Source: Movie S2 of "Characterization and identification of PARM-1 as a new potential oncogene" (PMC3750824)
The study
The authors study PARM-1, a poorly characterized transmembrane protein of the mucin family. They express tagged mouse and human versions in cultured cells, mainly NIH/3T3 mouse fibroblasts, and examine where the protein is, how it moves and how it affects cell growth.

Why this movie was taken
It is a test of the role of microtubules. Live NIH/3T3 cells transiently expressing human PARM-1 fused to GFP at its C-terminal end were incubated for 30 min with 1 µg/ml nocodazole, which interferes with microtubule polymerization, then imaged by confocal microscopy. There is a single greyscale panel; bright signal is PARM-1-GFP. No untreated cell is shown alongside and no other structure is labelled. The caption gives one image every 2 s for 10 min; the 300 frames fit this, but the printed clock runs only from 00:00 to 04:59, apparently min:s, so the true time scale is uncertain. No scale bar is visible.

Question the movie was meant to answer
How is the PARM-1-GFP signal distributed, and how much does it move, in a cell treated with nocodazole?

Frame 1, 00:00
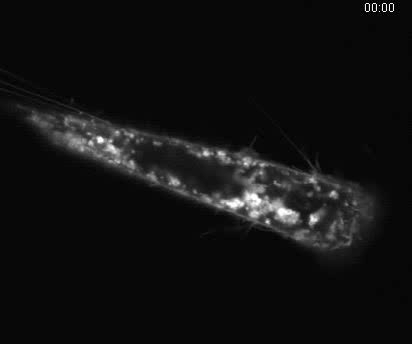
This NIH/3T3 fibroblast carries human PARM-1-GFP, a transmembrane mucin that, like other membrane proteins, is made in the ER, passes through the Golgi and travels in vesicles to and from the plasma membrane. In fibroblasts generally, kinesins and dynein haul such carriers along microtubules over long distances, and dynein also gathers the Golgi and late endosomes beside the nucleus. Nocodazole binds tubulin and blocks polymerization, so dynamic microtubules disappear. The movie asks where PARM-1 sits, and whether its carriers still travel, without those tracks.

After 30 min in the drug, PARM-1 is mostly on internal membranes. The largest, brightest clusters lie at one end of a dark, elongated zone that is probably the nucleus, while separate puncta line its flanks and extend into both ends of the cell. The broken-up clusters and scattered puncta would fit partly dispersed Golgi plus endosomes or lysosomes, but no organelle marker or untreated cell confirms this. A weaker pool outlines the cell edge and thin protrusions, probably filopodia or retraction fibres, so some PARM-1 has reached the plasma membrane, perhaps before treatment. The cell remains elongated and attached. One frame cannot show whether anything is moving; that needs the following images.

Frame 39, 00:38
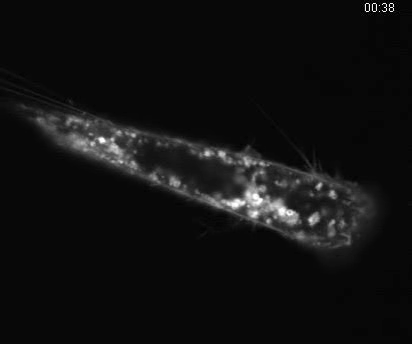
PARM-1-bearing organelles mostly hold their places relative to their neighbours, jostling locally rather than travelling. The bright clusters beside the presumed nucleus and the puncta along its flanks keep nearly the same arrangement, and no distinct body can be followed crossing the cell. That is what loss of microtubule tracks would predict, with diffusion, crowding and perhaps actin motors leaving only short movements, although small, fast or dim carriers could be missed. Beneath this, a slow collective movement is already under way: organelles in the tapered end creep together toward the nucleus by about 1% of the cell's length, while the blunt-end organelles stay put.

Some compartments do change. On the upper nuclear flank, an elongated body separates around 00:20 to 00:25 into two puncta a short distance apart. In the blunt end, streaky signal resolves into more separate puncta, and one body just beneath the upper cell edge becomes brighter and more distinct, through slight repositioning, membrane gathering or drift into focus. Within the large clusters, ring-shaped profiles become clearer. PARM-1 therefore probably sits on the limiting membrane of rounded vacuoles, favouring enlarged endosomes or lysosomes for at least part of these clusters, rather than Golgi alone.

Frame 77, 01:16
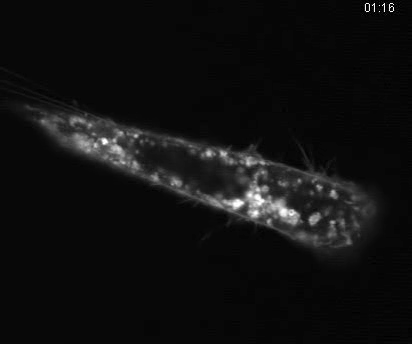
One PARM-1 punctum on the upper nuclear flank now makes a short directed run. From about 01:09 it parts from its partner and moves steadily along the flank toward the tapered end, covering nearly 3% of the cell's length by 01:16. Such a run is more than jostling. It could use a surviving track, since stable acetylated microtubules resist nocodazole in other cells (PMC2995476), or an actin motor or recoil of a stretched membrane. It is an exception: the ring-shaped vacuole stays almost in place, most other bodies only shuffle, and the tapered-end organelles keep creeping together toward the nucleus.

The cell surface changes faster. The long, thin protrusion on the upper edge of the blunt half keeps most of its reach at first, growing fainter, then around 01:00 to 01:03 is replaced by a much shorter, steeper one. It probably swung or tilted out of the confocal plane, though retraction would look similar. Short spikes also sharpen on the nearby bump and along the lower edge. Such protrusions are generally built on actin bundles, which nocodazole does not directly dismantle; PARM-1 in their membrane makes them visible. Swinging can be passive, so it does not by itself show that the cell's motors are still active.

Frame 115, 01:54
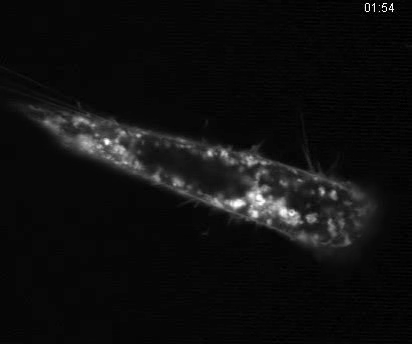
A PARM-1 membrane makes the clearest directed move so far. Between about 01:27 and 01:37 a thin, bright streak extends along the upper flank of the presumed nucleus toward the tapered end, its leading end covering about 4% of the cell's length, before settling as two puncta that stay near its path. The straight, stretched shape and steady advance suggest a membrane tubule or carrier drawn along a track, perhaps a nocodazole-resistant microtubule or an actin bundle; neither is labelled. It runs the same way as the punctum before it, so some directed transport probably survives in this cell.

Most other organelles stay confined. The ring-shaped vacuole barely moves. The compact body beside it becomes dimmer and lobed by about 01:29 while shifting toward the large cluster by about a third of its own width, then drifts partly back, a local excursion rather than transport. Near the upper edge of the blunt end, another body brightens and changes shape with only a small shift. Tapered-end organelles continue their slow shared creep toward the nucleus.

At the surface, the short, steep protrusion on the blunt half becomes visible to a much greater length by about 01:35 and turns more upright. This quick recovery favours swinging through the focal plane over retraction and regrowth. Below the cell, a straight strand shrinks to a small hooked remnant, through bending, retraction or loss of focus.

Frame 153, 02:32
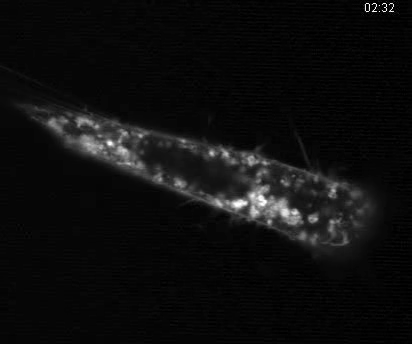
PARM-1 organelles near the blunt end rearrange in short steps, while the main clusters hold nearly still and the tapered-end organelles go on creeping together toward the nucleus. Of two neighbouring bodies beneath the upper edge of the blunt end, the one nearer the nucleus edges toward its partner by 02:00. By 02:07 only the partner is distinct, and it later looks lobed. The two may have docked or fused, but the first could equally have left the focal plane. Either needs only a short displacement. The flank streak's two remnants stay where they settled, so its earlier advance was a single brief event. Deeper in the blunt end, the fine curved profile along the margin, faintly present from the start, becomes a clearer line, probably a membrane tubule or fold of the cell margin.

The ring-shaped vacuole stays in place, its lumen becoming less clear at 02:32, probably through a small focal change.

The long surface protrusion leans toward the tapered end and by 02:13 shows two diverging filaments, which look like one again by about 02:26. Two filaments swinging relative to each other could therefore explain some of its earlier apparent shortening and lengthening, without actin-driven regrowth.

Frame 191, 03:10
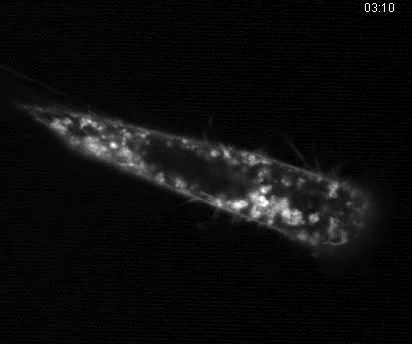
Two small PARM-1 carriers make brief directed runs against a confined background. From about 02:35 to 02:44 a small body in the blunt end moves about 3% of the cell's length away from the nucleus, passing beneath the lobed body at the upper edge before fading. From about 02:51 to 03:00 a faint punctum leaves its neighbour on the upper nuclear flank and travels some 5% of the cell's length toward the tapered end, stopping beside another punctum at the nuclear border. It follows the route of the earlier flank movements, so a shared surviving track is plausible, though none is labelled.

The larger organelles do not behave this way. The brightest punctum in the tapered end keeps its place among its neighbours, and the whole group continues edging toward the nucleus together, a movement of the cell or its cytoplasm rather than motors hauling individual carriers. At the blunt end, the curved profile near the margin persists as a hook, so it is a fairly stable membrane tubule or fold.

At the surface, the long protrusion pivots gradually toward the tapered end, a second, shorter filament is visible near its base, and the long one is faint and shorter by 03:10, by tilting out of focus or retraction. Several of the long fibres beyond the tapered tip have also faded, leaving one clear, probably with a change of focus.

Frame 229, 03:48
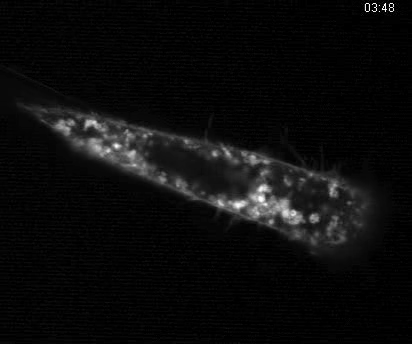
The tapered end probably keeps contracting slowly. Its PARM-1 organelles, including the brightest punctum, keep roughly the same order and creep together toward the nucleus at the same steady pace as before. The cell tip follows by a smaller amount, while the blunt-end organelles barely move. A whole-field drift would shift everything, so a local cytoplasmic flow or shortening fits better. In other cells, nocodazole releases GEF-H1 from microtubules and activates RhoA, with cell rounding (PMC7399486), so raised actomyosin tension is a plausible but untested cause here. It is not transport of individual carriers.

The ring-shaped vacuole regains its dark lumen from about 03:16 in the same place, supporting a focal change as the cause of its earlier blurring. The neighbouring body also looks more ring-like, so it may be a vacuole or a tight cluster. At the top of the large cluster, membranes rearrange from about 03:36 and begin to outline a curve around a dark gap. The blunt-end hook starts to break into puncta by 03:48; it may be fragmenting or tilting.

At the surface, an upright spike becomes clearer near the blunt end, and the long protrusion now looks kinked or forked.

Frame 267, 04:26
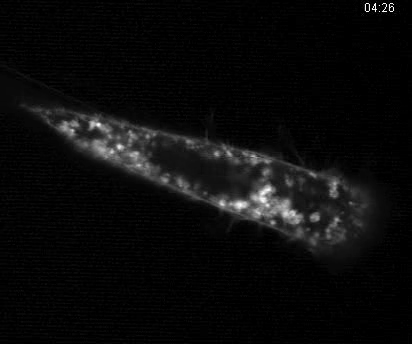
The tapered end keeps shortening slowly, and the visible cell tip now keeps pace with the organelles behind it. The tip, the brightest punctum and its neighbours creep toward the nucleus together, each by about 1% of the cell's length. Organelles along the nuclear flanks shift less and those in the blunt end hardly at all. This gradient along the cell argues against stage drift and favours contraction of the tapered end, probably actomyosin-driven, although weakening adhesion at the tip could contribute.

Within that shared movement, PARM-1 compartments only rearrange locally. An arch-shaped cluster near the tip develops a distinct bright punctum by about 04:07 that then persists, through membrane gathering, rotation or a focal change. The large cluster beside the nucleus shows a clear curved profile at about the same time. The ring-shaped vacuole stays put but loses its clear lumen again, and its neighbour looks more compact, probably from refocusing. No carrier is seen making a directed run like the earlier ones along the nuclear flank.

The long surface protrusion fades while still showing two filaments, consistent with tilting out of focus.

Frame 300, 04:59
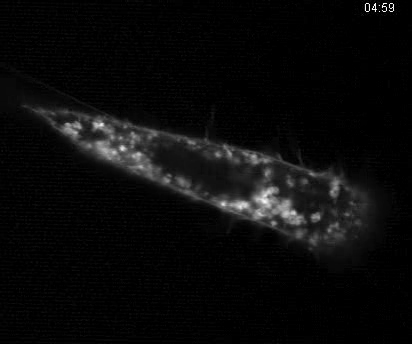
PARM-1 organelles remain locally confined to the end of the movie, while the tapered end and its tip keep creeping toward the nucleus. The brightest punctum there and its neighbours again shift together, flank puncta less and blunt-end bodies hardly at all, as expected for slow contraction. The curved profile at the top of the large cluster persists. The isolated body beside that cluster becomes more lobed, and a small body deeper in the blunt end grows distinct from about 04:37, by slight rearrangement or focus. No carrier makes a visible directed run in this last stretch, so the few brief ones along the nuclear flank and in the blunt end remain exceptions. That is consistent with transport that depends largely on microtubules, but this cell alone cannot prove it.

The surface keeps changing: a slanted spike appears on the blunt-end bump around 04:37 to 04:42, then is lost from view by 04:48, through retraction or tilting. The long protrusion resolves by 04:59 into two filaments with separate bases, so its forked appearance probably came from two overlapping filaments rather than a branch.

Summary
PARM-1-GFP marks a mostly internal membrane pool in this nocodazole-treated fibroblast: large clusters beside the presumed nucleus, scattered puncta, and a weaker plasma membrane pool outlining thin protrusions. In untreated fibroblasts, kinesins and dynein carry such compartments along microtubules. Here most compartments jostle or change shape in place, and a ring-shaped vacuole in the large cluster (clear at 01:16 and 03:48) stays nearly put. A few small carriers nevertheless make brief directed runs: along the upper nuclear flank toward the tapered end (about 01:09, 01:27 and 02:51), and in the blunt end away from the nucleus (about 02:35). Each covers roughly 3 to 5% of the cell's length.

A slow collective creep runs from 00:00 to 04:59 at a nearly steady pace. Organelles near the tapered tip move farthest toward the nucleus (about 7% of the cell's length), the brightest punctum somewhat less, nuclear flanks about 2 to 3%, the large cluster 1 to 2%, and the blunt end hardly at all. Structures at the tip also move inward, although the outline at first seems to hold because a fainter extension comes into focus. This fits contraction of the tapered end, with or without cytoplasmic flow. Surface filaments swing, fade and reappear throughout.

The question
PARM-1-GFP lies mainly in perinuclear clusters and in puncta along the nuclear flanks and in both cell ends, with less at the cell surface. Movement is limited but not absent: local rearrangement, shared creep, and rare short runs. The study's companion movie shows an untreated cell at 37 °C; there the same tracking finds straight runs about six times as often per tracked punctum, while a cell at 4 °C has about as few as this one. That supports microtubule-dependent transport, but it compares single cells in separate movies at only roughly matched scale, with no labelled tubulin. Small, fast or out-of-focus carriers could be missed, and the uncertain clock prevents reliable speeds.

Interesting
1. Some directed runs survive nocodazole, three of them along one flank and all three toward the tapered end. In other cells, acetylated microtubules resist the drug (PMC2995476), so a stable track is plausible; actin motors or elastic recoil are alternatives. I am confident of the runs, not their cause. Test: label tubulin and acetylated tubulin, and try vinblastine or an actin inhibitor.

2. Tapered-end contents creep toward the nucleus in a graded way. This could be actomyosin contraction through GEF-H1 and RhoA, which nocodazole activates in other cells (PMC7399486). I am confident of the movement, not its cause. Test: add blebbistatin or a ROCK inhibitor, track untreated cells, and label actin and the nucleus.

3. Some PARM-1 compartments look like rings (01:16, 03:48), suggesting PARM-1 on the limiting membrane of enlarged endosomes or lysosomes. The untreated cell also has ring-shaped compartments, so the drug need not cause them, though overexpression might. Confidence is moderate for a ring and low for identity. Test: co-image LAMP1, Rab7, EEA1 and a Golgi marker, with z-stacks and endogenous PARM-1.

4. PARM-1 labels thin surface filaments, including long fibres beyond the tip, of which fewer are visible later. Its presence there is fairly certain; enrichment and fibre loss are not, because focus changes. Test: compare with a general membrane marker and F-actin in z-stacks.

